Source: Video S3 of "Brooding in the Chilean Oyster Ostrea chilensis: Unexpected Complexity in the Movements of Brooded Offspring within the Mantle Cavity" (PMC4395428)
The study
Females of this oyster keep their young free in the mantle cavity for about eight weeks, beside the gills and labial palps used for feeding. The authors cut a 3-4 mm hole in the shell, insert a 2.5 mm endoscope and film brooding and non-brooding adults, to study how food and offspring are handled.

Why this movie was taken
It belongs to the observations of females brooding early embryos (unshelled or very early shelled, no velum, non-swimming, mean size about 275 µm), at the face of the gill lamella. The gill has a ventral food groove at its free edge and a dorsal one at its base. The view is a round endoscope field under cold xenon white light, with no fluorescent marker; colours are natural. Oysters were in seawater at 17-18 °C with Isochrysis microalgae; red plastic particles were added in filming sessions, but whether they appear here is not stated. Printed text gives a title and, at least late in the clip, anterior and posterior. No clock or scale bar is visible in the frames checked; playback speed is not stated.

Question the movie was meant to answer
What happens to early embryos at the mother's gill surface: do they move, by what path, and in which direction relative to the gill's edges?

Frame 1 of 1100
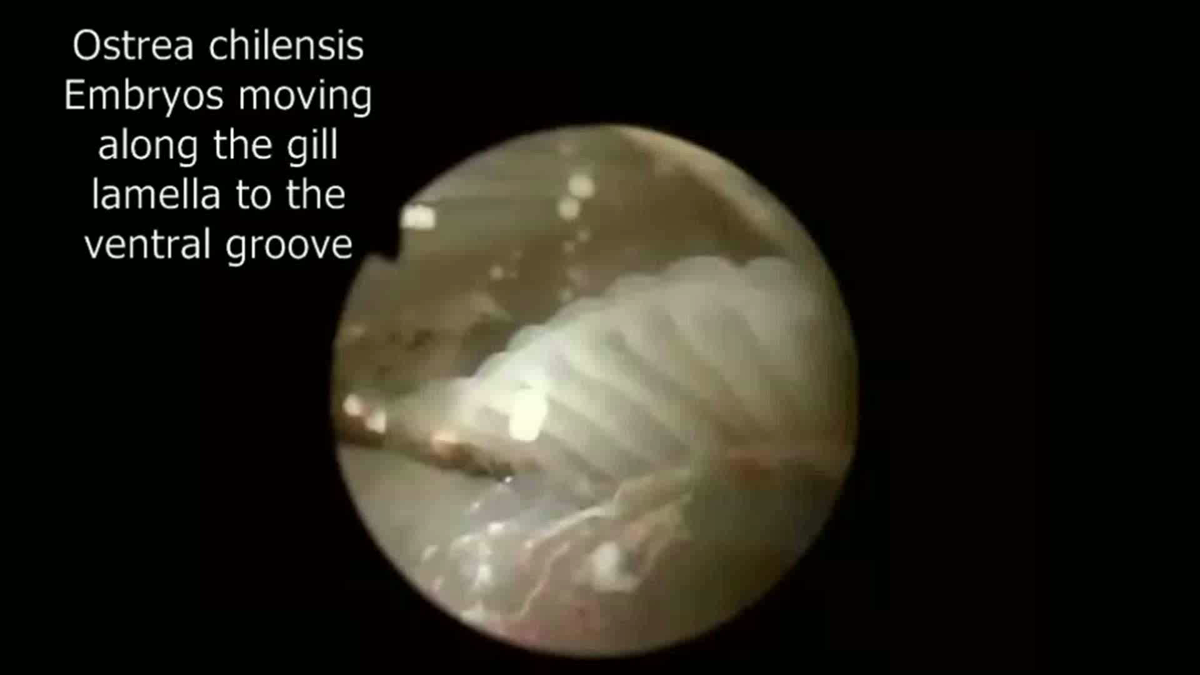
The mother's gill is both her food collector and the surface her brood lies against, and here it is spread open in the mantle cavity. Its pale lamella is thrown into parallel folds, the plicae, each a group of ciliated filaments; they show as ribs ending in a scalloped margin, which is probably the free ventral edge, although nothing in the frame labels it.

In oysters generally, lateral cilia pump water between the filaments, while frontal cilia carry trapped particles along the filament faces. Material on the plical crests tends to go to the ventral groove, and finer material in the troughs to the dorsal groove at the gill base. Both grooves lead toward the labial palps and mouth.

Early embryos, about 275 µm across and lacking a velum, cannot swim, so any steady travel would have to come from maternal cilia, water currents or tissue movement. The test is whether the gill handles them like large particles and sends them ventrally, as the title states.

For now the lamella looks extended and intact, not visibly contracted. A bright, elongated body on its anterior face is probably two touching embryos, already resting on the plicae. Small pale bodies beyond its margin could be embryos, but some may be glare. The strands and pale clump beside the gill could be mucus-bound material or mantle tissue. One frame cannot show transport.

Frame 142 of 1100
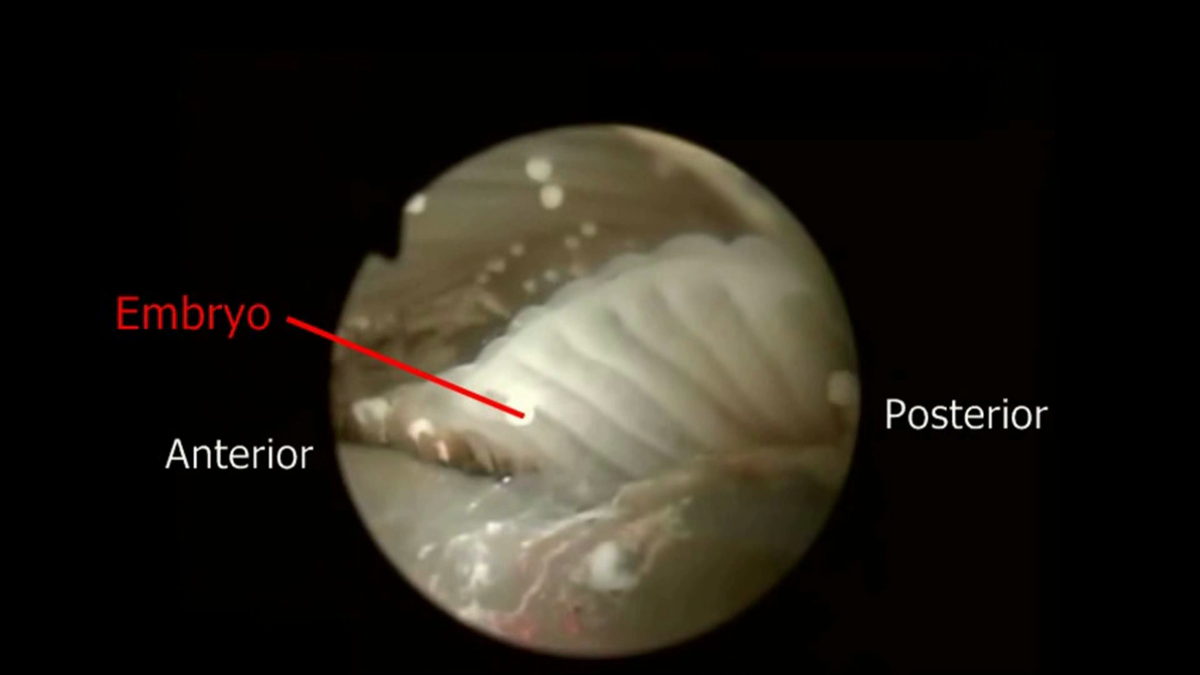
The gill already carries one embryo over its ventral edge while it holds that embryo's neighbour in place. At the start two embryos touch on the anterior face. One separates, travels ventrally and slightly anteriorly along the plicae, and passes beyond the scalloped margin within about 20 frames. It then looks smaller, shifts posteriorly along the outer side by nearly its own width, and slips out of sight behind the edge by about frame 35. Frontal cilia probably carry it along the plicae. It may have dropped toward a groove at the edge or passed to the far side; the view cannot separate these.

The labelled embryo is the one left behind, and it barely moves for the rest of the interval. Because its neighbour left from the same spot, lodging or adhesion explains its stillness better than a lack of transport there. It looks nearly as wide as a plica, which would make it far too large to pass between filaments.

Another embryo enters at the posterior edge of view, then slips back posteriorly and dims, so movement is not all one way. The paired bodies beyond the margin shift slightly anteriorly and change alignment. The margin itself moves a little, but far less than the embryo that crossed it.

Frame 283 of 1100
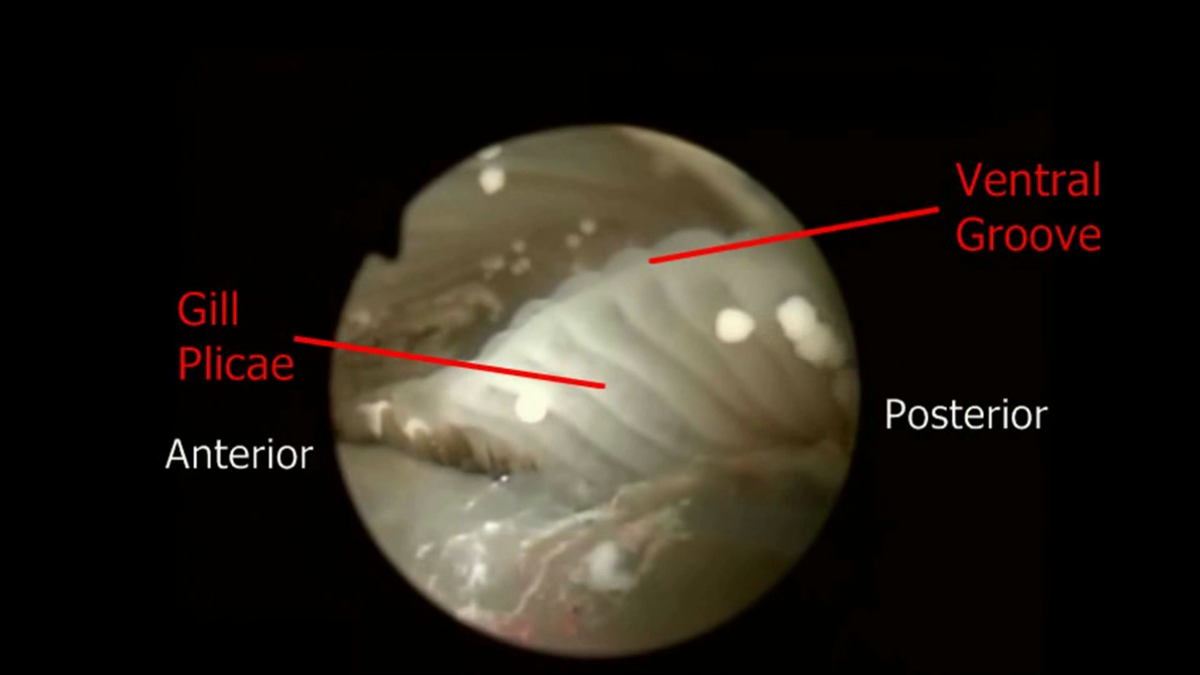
Embryos are now arriving on the posterior part of the gill face, so the brood is moving over this surface even though it cannot swim. The body lingering at the posterior edge shifts gradually inward, anteriorly and toward the margin, which is now labelled as the ventral groove. Brighter bodies appear ahead of it, and by the end one lies alone and more anterior, with two touching behind it. Their similar look makes it uncertain which is which between views.

The displacement so far has both ventral and anterior components, and none of these embryos is seen reaching the groove. Frontal cilia running along the plicae would explain ventral travel; the anterior shift across the plicae probably needs water flow or mucus as well.

The anterior embryo has barely moved while the gill stays in place, so transport is uneven: perhaps it is lodged or out of effective ciliary contact. Beyond the margin, the paired bodies drift anteriorly, suggesting flow along the mantle cavity.

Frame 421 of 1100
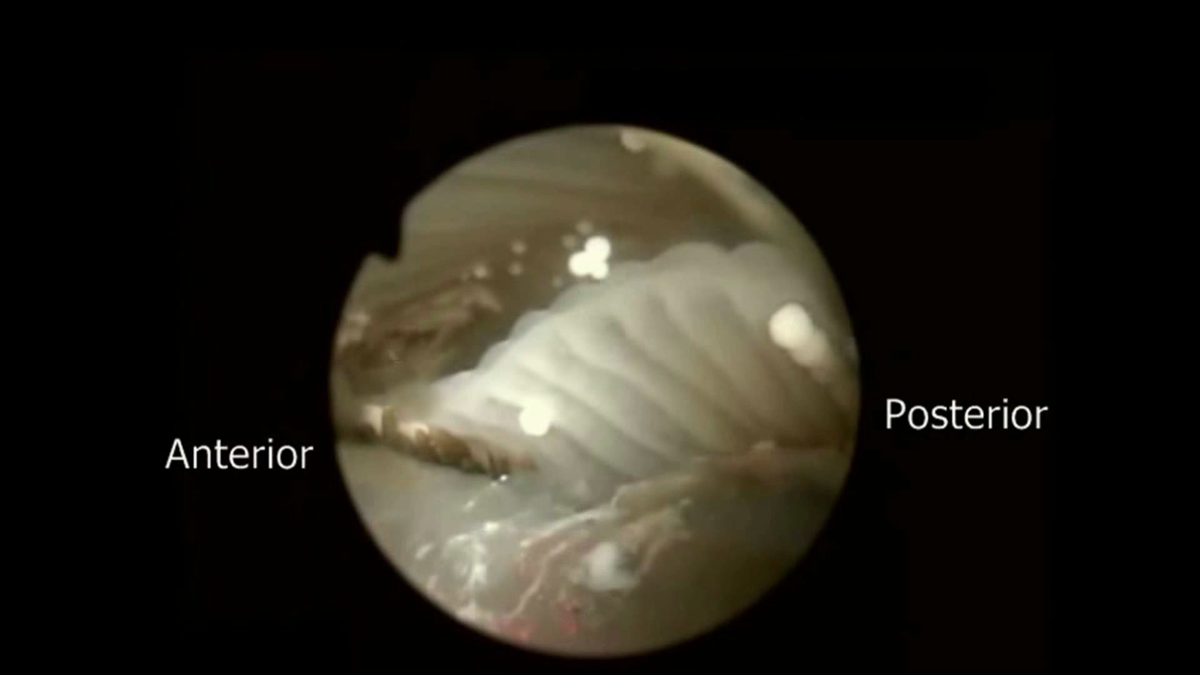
The gill is now delivering embryos from its posterior face to its ventral edge, and at the same time one goes the other way. Two single embryos leave the posterior group one after the other and reach the margin close together at about frame 331. A third crosses quickly farther posteriorly near frame 395. A three-lobed cluster follows and lies just beyond the scalloped margin at the end, its lobes still together, so mucus or simple adhesion probably binds them. The three singles look smaller past the edge and then disappear behind it; whether they enter the groove or pass over it is unresolved.

The path is bent. The first two singles start almost straight anteriorly, across the plicae, the leader even slightly away from the margin; they then turn ventrally and finish along the plicae. Frontal cilia could drive the last leg, while the first probably needs water flow above the filaments.

Another embryo leaves the same posterior place but turns dorsally. From about frame 371 it moves toward the gill base, dims and shrinks, and sinks behind the tissue there by about frame 423. It has probably come off the gill face and is falling or being drawn toward the dorsal groove, which is not resolved.

The anterior embryo still has not moved, although others pass, which favours local lodging.

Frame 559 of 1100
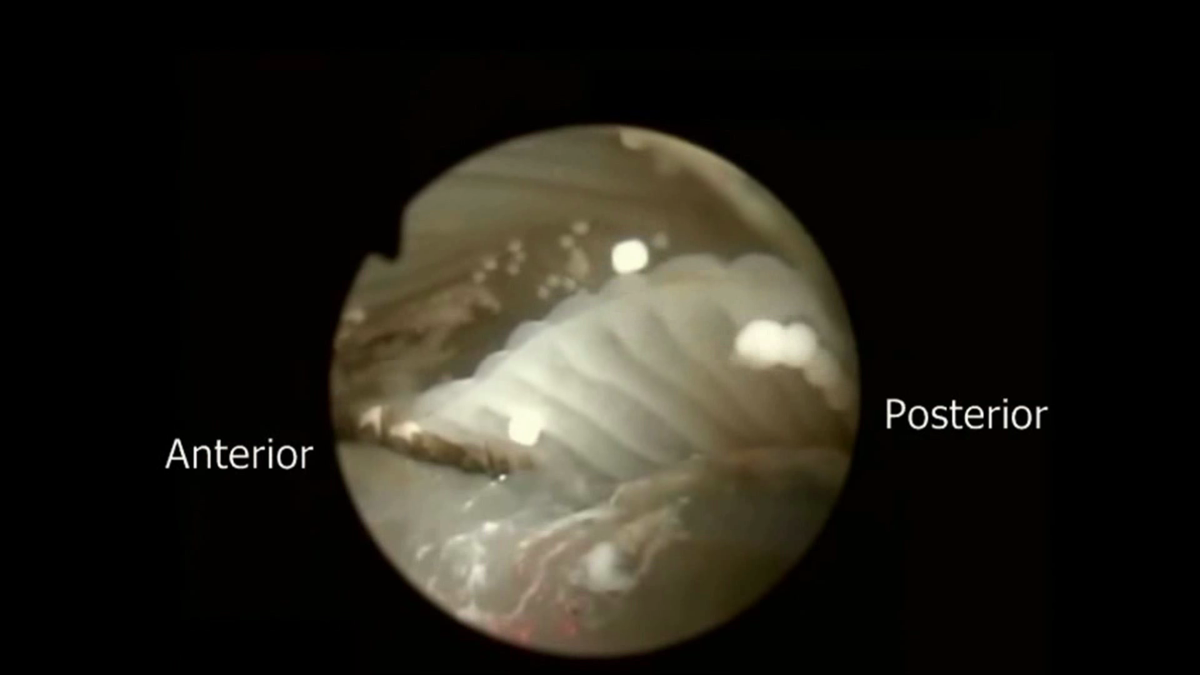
The gill is now passing embryos over its ventral edge repeatedly and almost in file, so the earlier delivery was not a single event. The three-lobed cluster slips behind the margin soon after the interval starts. Five single embryos then leave the posterior group in turn and cross the edge, four of them between about frames 459 and 495 and the last near frame 555. Each looks smaller beyond the margin, and the first four then drop out of sight behind it. They must therefore round the free edge; whether the groove takes them or they pass to the far side of the gill is hidden.

The bent path largely holds. An embryo first moves mainly anteriorly across the plicae and turns more ventrally as it nears the margin. Frontal cilia probably supply the ventral leg, with water flow or mucus adding the anterior one. Speeds differ: most cross in a dozen frames or so, while the last takes nearly three times as long.

Others wait close together at the posterior edge of view. One dim embryo there moves dorsally instead and disappears (about 491-507), so this site again sends a minority toward the gill base.

Small pale bodies are more numerous beyond the margin, possibly more distant embryos or particles. The anterior embryo stays lodged.

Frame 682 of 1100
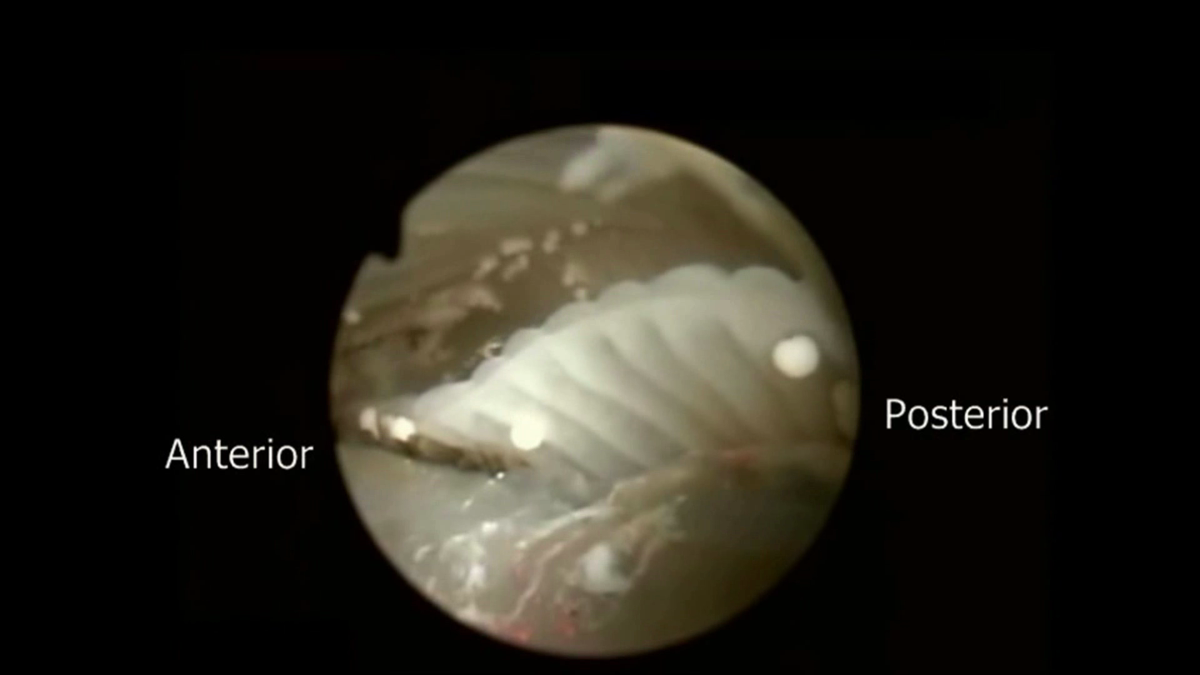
The gill carries one more embryo over its ventral edge, and then delivery pauses. The embryo already beyond the margin drops out of sight behind it by about frame 569. The leading member of the posterior pair then breaks away, crosses several plicae anteriorly and increasingly ventrally, and reaches the margin by about frame 581. It passes beyond the edge by 589 and sinks behind it by about 601, like those before it, so whether it enters the groove is again hidden.

Its partner then stays almost fixed, although it lies where others set off. Probably an embryo must first come free of mucus or neighbours, or meet a strong enough current, before it travels quickly. The dimmer embryo touching it slips back posteriorly out of view, so movement here is not strictly one-way; separation from the brighter one suggests weak adhesion.

Beyond the margin, the small pale bodies hold their pattern until late, then rearrange as pale material swings in above them. This weakens my idea of steady flow there; many probably rest on mantle tissue that moves. The anterior embryo remains lodged.

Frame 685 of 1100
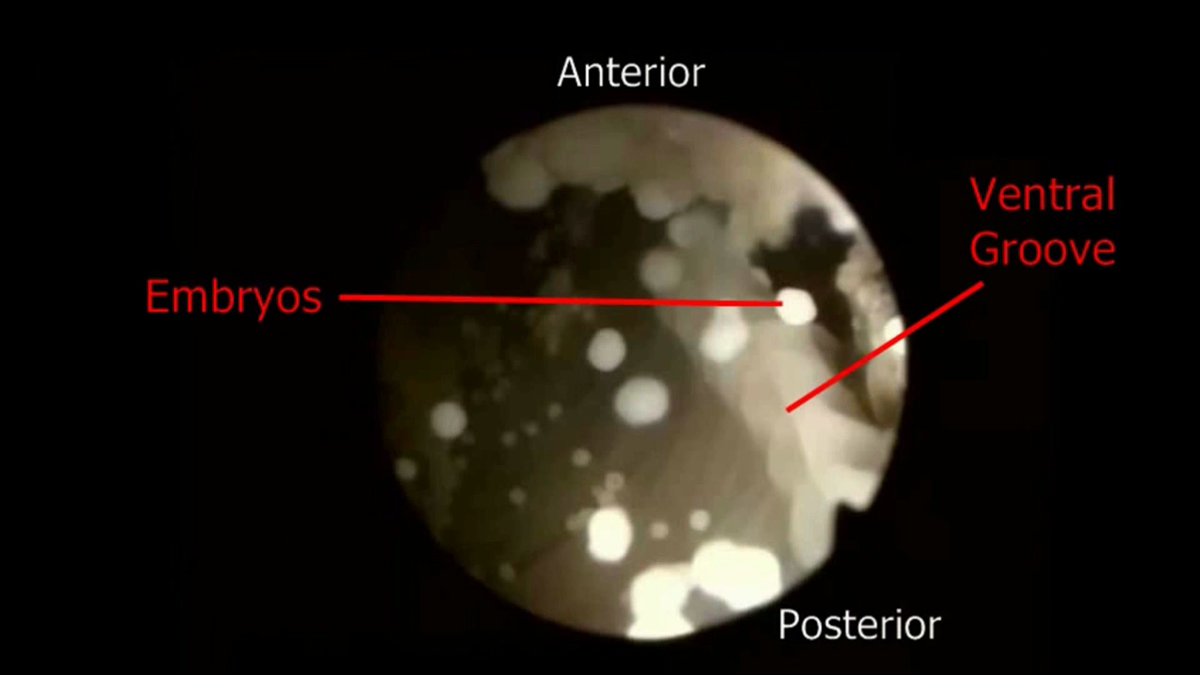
The brood is now seen at a second site, where many more embryos lie around the gill's ventral edge at once. This is a cut to another view, possibly another gill region or female, so the posterior embryo's fate at the first site stays unknown and none of these embryos can be matched to earlier ones.

The labelled ventral groove runs between the anterior and posterior ends along a pale, folded margin. One or two touching embryos overlap this band and the labelled one lies beside it, while others are scattered over the darker, finely striped surface, probably gill filaments. The brightest are grouped posteriorly. Paler rounded bodies crowd the anterior end and may be packed embryos, though tissue folds are possible. The much smaller bodies could be distant embryos or particles.

Nothing moves over these few frames, too short a span to judge transport. This view can now test whether embryos, once at the groove, travel along it anteriorly, toward the palps.

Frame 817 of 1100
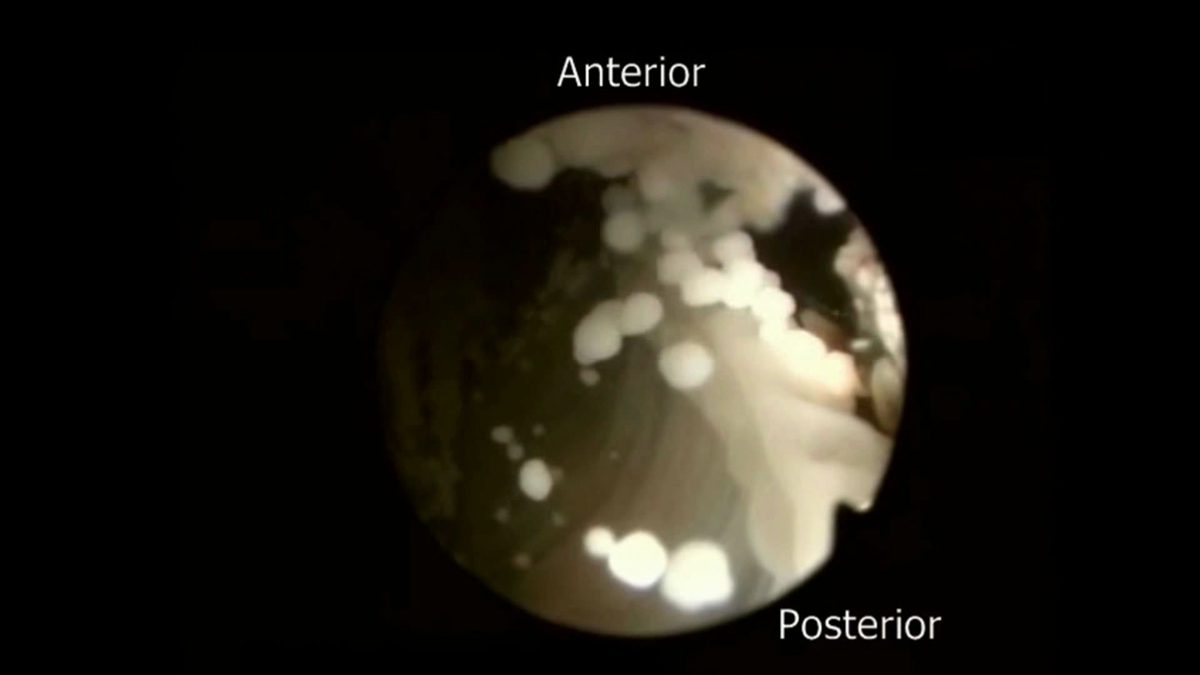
Embryos are now passing over the ventral groove from its outer side and away over the striped gill face, the opposite of delivery. A large, bright embryo comes in from beyond the ventral margin, crosses the pale band and keeps going, reaching the band's inner side by the end, smaller and dimmer. A second crosses the band near its posterior end and joins the bright posterior cluster by about frame 740. Embryos at the anterior part of the groove also slide inward off its outer edge. The groove tissue stays in place, so this is real transport. Because these embryos dim and shrink as if receding from the lens, water flow probably carries them above the surface.

Over the striped surface, several embryos drift farther from the groove, most of them somewhat posteriorly. In a companion clip of the same study, the authors label embryos falling to the dorsal groove and later re-attaching to the lamella; this drift would fit the falling part of such a loop, though no return is seen here.

At the anterior groove, one or two embryos have become a crowded row along the outer edge, most obvious near the end, so supply there exceeds clearance. The posterior cluster loosens into a short row. Steady anterior travel inside the groove is not shown.

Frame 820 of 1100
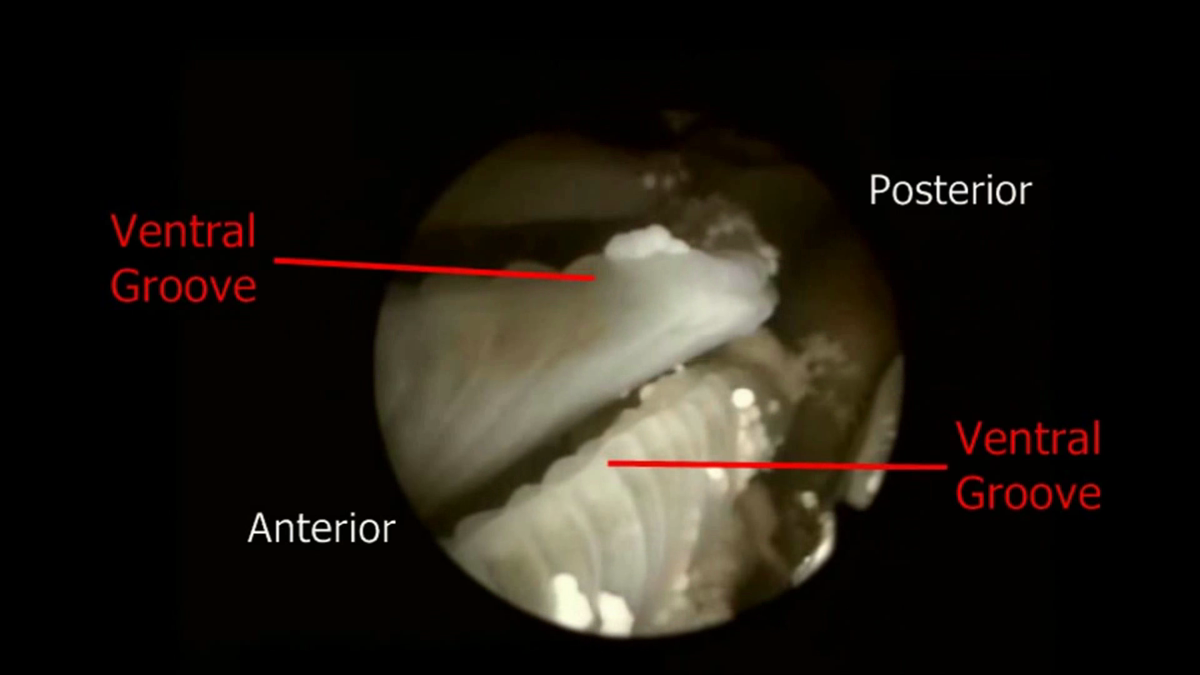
The mother's gill now presents two ventral edges at once, because the film cuts to a third site, so the fate of the anterior row at the previous groove stays unknown. Two lamellae, probably of neighbouring demibranchs, lie side by side across a narrow gap, each with its ventral groove labelled. One shows its plicae clearly; the other has a smoother-looking face.

A lobed white clump sits on the groove edge of the smoother lamella, toward its posterior end. It is probably several embryos held together by mucus or adhesion, like the earlier three-lobed cluster. On the plicate lamella, a single bright embryo lies at the posterior end beside a string of smaller pale bodies, perhaps mucus-bound material. Bright bodies farther down its face may be more embryos, although glare is possible.

Nothing has visibly moved since the cut. With the axis labelled, the clump can now show whether the groove carries embryos anteriorly, which earlier views left unproven.

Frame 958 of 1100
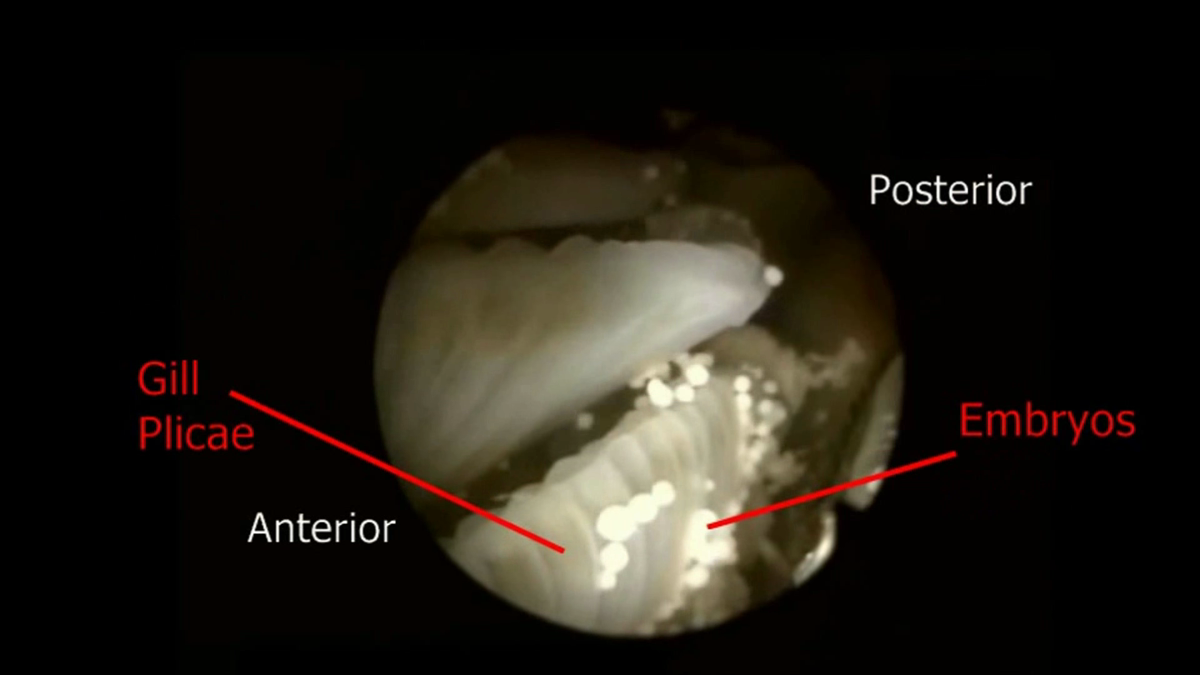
The mother's gill is now sending embryos up its plicate face in quick succession. Groups enter from the dorsal side and advance along the plicae toward the ventral groove, in loose clusters and then a chain. At the anterior plicae about six single embryos reach the scalloped margin one after another and cross it; each dims or disappears just beyond. The last of them is the small, dim body left in the gap between the lamellae, so it has passed the edge into deeper water. The path largely follows the plicae, which fits transport by frontal cilia better than the oblique start at the first site.

A denser stream on the posterior plicae climbs to the margin, where embryos accumulate. One near the posterior end moves anteriorly along the margin by about two of its own widths (roughly 821-869), more than the gill shifts. Others later collect along the same edge. This is the anterior direction expected beside the groove, although the embryo rides on the outside.

On the other lamella, the clump breaks up and its embryos shift posteriorly along the groove edge. One rounds the tip and another remains there. Neighbouring edges therefore carry embryos in opposite directions, probably because water flow moves those lying outside the groove.

